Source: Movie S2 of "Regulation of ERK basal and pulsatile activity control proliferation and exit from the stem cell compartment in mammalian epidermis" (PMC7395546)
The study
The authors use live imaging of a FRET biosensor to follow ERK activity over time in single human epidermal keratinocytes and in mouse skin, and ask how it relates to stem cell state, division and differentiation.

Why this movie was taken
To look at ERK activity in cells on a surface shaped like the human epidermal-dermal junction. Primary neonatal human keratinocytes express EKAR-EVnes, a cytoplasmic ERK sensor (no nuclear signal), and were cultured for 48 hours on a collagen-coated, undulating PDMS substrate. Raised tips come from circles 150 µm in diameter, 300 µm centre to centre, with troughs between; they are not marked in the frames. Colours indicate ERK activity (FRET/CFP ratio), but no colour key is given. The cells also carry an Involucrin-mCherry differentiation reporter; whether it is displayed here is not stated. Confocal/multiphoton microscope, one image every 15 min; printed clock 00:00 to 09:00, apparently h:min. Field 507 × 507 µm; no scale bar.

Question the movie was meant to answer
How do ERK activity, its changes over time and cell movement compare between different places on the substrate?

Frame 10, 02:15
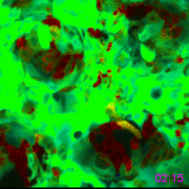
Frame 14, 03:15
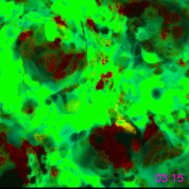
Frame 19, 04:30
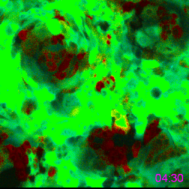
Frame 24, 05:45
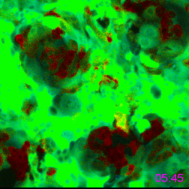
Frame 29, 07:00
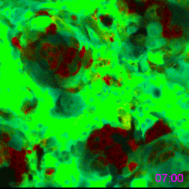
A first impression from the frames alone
All five probable divisions fall within one small strip of the field. Frames: the probable mitoses at 02:30, 03:45 (two), 04:30 and 06:30 all lie in an area of very roughly 75 by 150 µm by eye, a few per cent of the field. Those at 03:45 and 06:30 occur at almost the same place, beside the same broad flat cell. The notes report divisions outside patches but not this tighter clustering. Inference: it may be a local proliferative niche, related cells cycling together, or a stretched zone beside moving patches. The strip also holds many dim, unsaturated gap cells, so divisions may simply be easier to see there.

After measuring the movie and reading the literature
Dividing skin cells bunch, but not all
In one movie, five of six skin-cell divisions that could be recognised fell in one small strip of a trough, but the sixth was about 240 µm away on a raised tip, and neighbouring cells also tended to divide close together in time in one flat-culture movie, so the strip is not shown to be a special zone.

What cannot be settled comes first. This is one field with six recognised divisions, no chromatin label, no lineage and no replicate, so the cause of any clustering is untested.

The first reader saw five divisions in a small strip of the trough between raised tips. Those five are real. Each cell darkens or rounds and splits within a frame or two, leaving persistent daughters: 02:30, 03:45 twice, 04:30 and 06:30. They occupy about 75 by 140-150 µm, some 4% of the field, 122-156 µm from the nearest tip centre of Fig. 5D.

'All' fails: the count is five of six. A cell so bright that its display is clipped shows a nucleus until about 04:15, is a smooth ball at 05:00-05:30, and has two nuclei from about 06:00. It is about 240 µm away, inside a tip circle. I call it probable. It shows that a bright division was overlooked here; how many others were hidden is unknown.

Is five of six surprising? As listed, the five are tighter than random points (p about 0.001). But two are touching cells dividing 45 min apart, and two more share a site. With the pair merged and the sixth included p is 0.013-0.036; with the shared site merged too it is 0.05-0.11. The test was chosen after seeing the cluster. Brightness alone does not explain it: strip and remaining trough have equal saturated and dim fractions.

Is topography needed? In the one flat movie scored, S1, 27 divisions accepted by eye gave 11 pairs within 60 µm and one hour, against 4-5 expected (p about 0.005). So time-linked bunching occurs without topography in that colony. Other S1 results do not support it: pairs at any time were not significant (p=0.16), and the fullest strip-sized box held 4 divisions, no more than its null. Nor did S1 contain five consecutive divisions as tight as here (111 against 90 µm). The two divisions at the shared S2 site are nearly three hours apart, so synchrony cannot explain them.

The source paper plots ERK, motility and Involucrin on the substrate, not division. The nearest study opened, on the same kind of substrate, found no tip/base difference in Ki67. In mouse skin, local ERK bursts and divisions are already linked.

Verdict: five of six, from three sites. Ordinary neighbour bunching plus an overlooked bright cell is likeliest (about 55%), with chance next (about 20%). A niche or stretched zone is unproven. Mapping mitoses over many fields with a chromatin reporter would decide.

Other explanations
1) Chance plus post hoc choice (about 20%). For: three sites plus M6 give p=0.05-0.11. Against: p=0.013-0.036 when only the touching pair is merged.
2) Purely a visibility effect (about 17%). For: M6 was saturated and missed; more may be hidden. Against: strip and remaining trough have equal saturated and dim fractions; tiled sheets of the field, on which the known events could be seen, showed no other clear one.
3) Topographic or mechanical proliferative zone between three tips (about 6%). For: all five lie 122-156 µm from tip centres; cluster slightly tighter than any in S1. Against: M6 divides within a tip circle; published Ki67 shows no tip/base difference; one field. No strain or stretch was measured.
4) Not divisions (about 2% for M1-M5; about 10% for M6 alone, which is judged through clipping).

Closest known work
Nearest opened: PMC6401207 (passages read): human keratinocytes on the same kind of undulating PDMS; Ki67 fractions do not differ between tips and bases. Same system; but fixed cells, and the passages read do not test clustering of mitoses within the trough. PMC4337632 (passages read): in mouse ear skin, ERK bursts spreading to about 50 µm are associated with division and G2/M progression; in vivo, no topography. PMC6388717 (passages read): states that earlier work found separate topographical cues place stem, differentiated and proliferating cells; no live mitosis map in the passages read. Not opened: PMC9613772 (abstract), PMC13473582 (abstract opening; title reports cell-cycle synchronization in bone marrow stromal colonies). Left as new: only a live count of six divisions in one field on this substrate, five of them close together; no new principle.

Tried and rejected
Left-edge dark doublet (frames 15-18), upper-right cyan pair, lower-left dark pair present from frame 1, red pair at the right edge (frames 8-11): inspected, no clear rounding and split; the left-edge one is ambiguous because it is cut by the frame edge. First S1 detector (small-nucleus births) gave mostly false candidates; replaced by a late-mitosis colour signature with acceptance by eye. Two adjacent S1 entries may be one; dropping one leaves 9 close pairs within 1 h instead of 11 (p not recomputed). Negative results: S1 box count equal to its null; S1 any-time pair count p=0.16; strip no dimmer or less saturated than the rest of the trough. Not run: test against counted cells in S2, which saturation prevents; any lineage, strain or cell-cycle measurement.

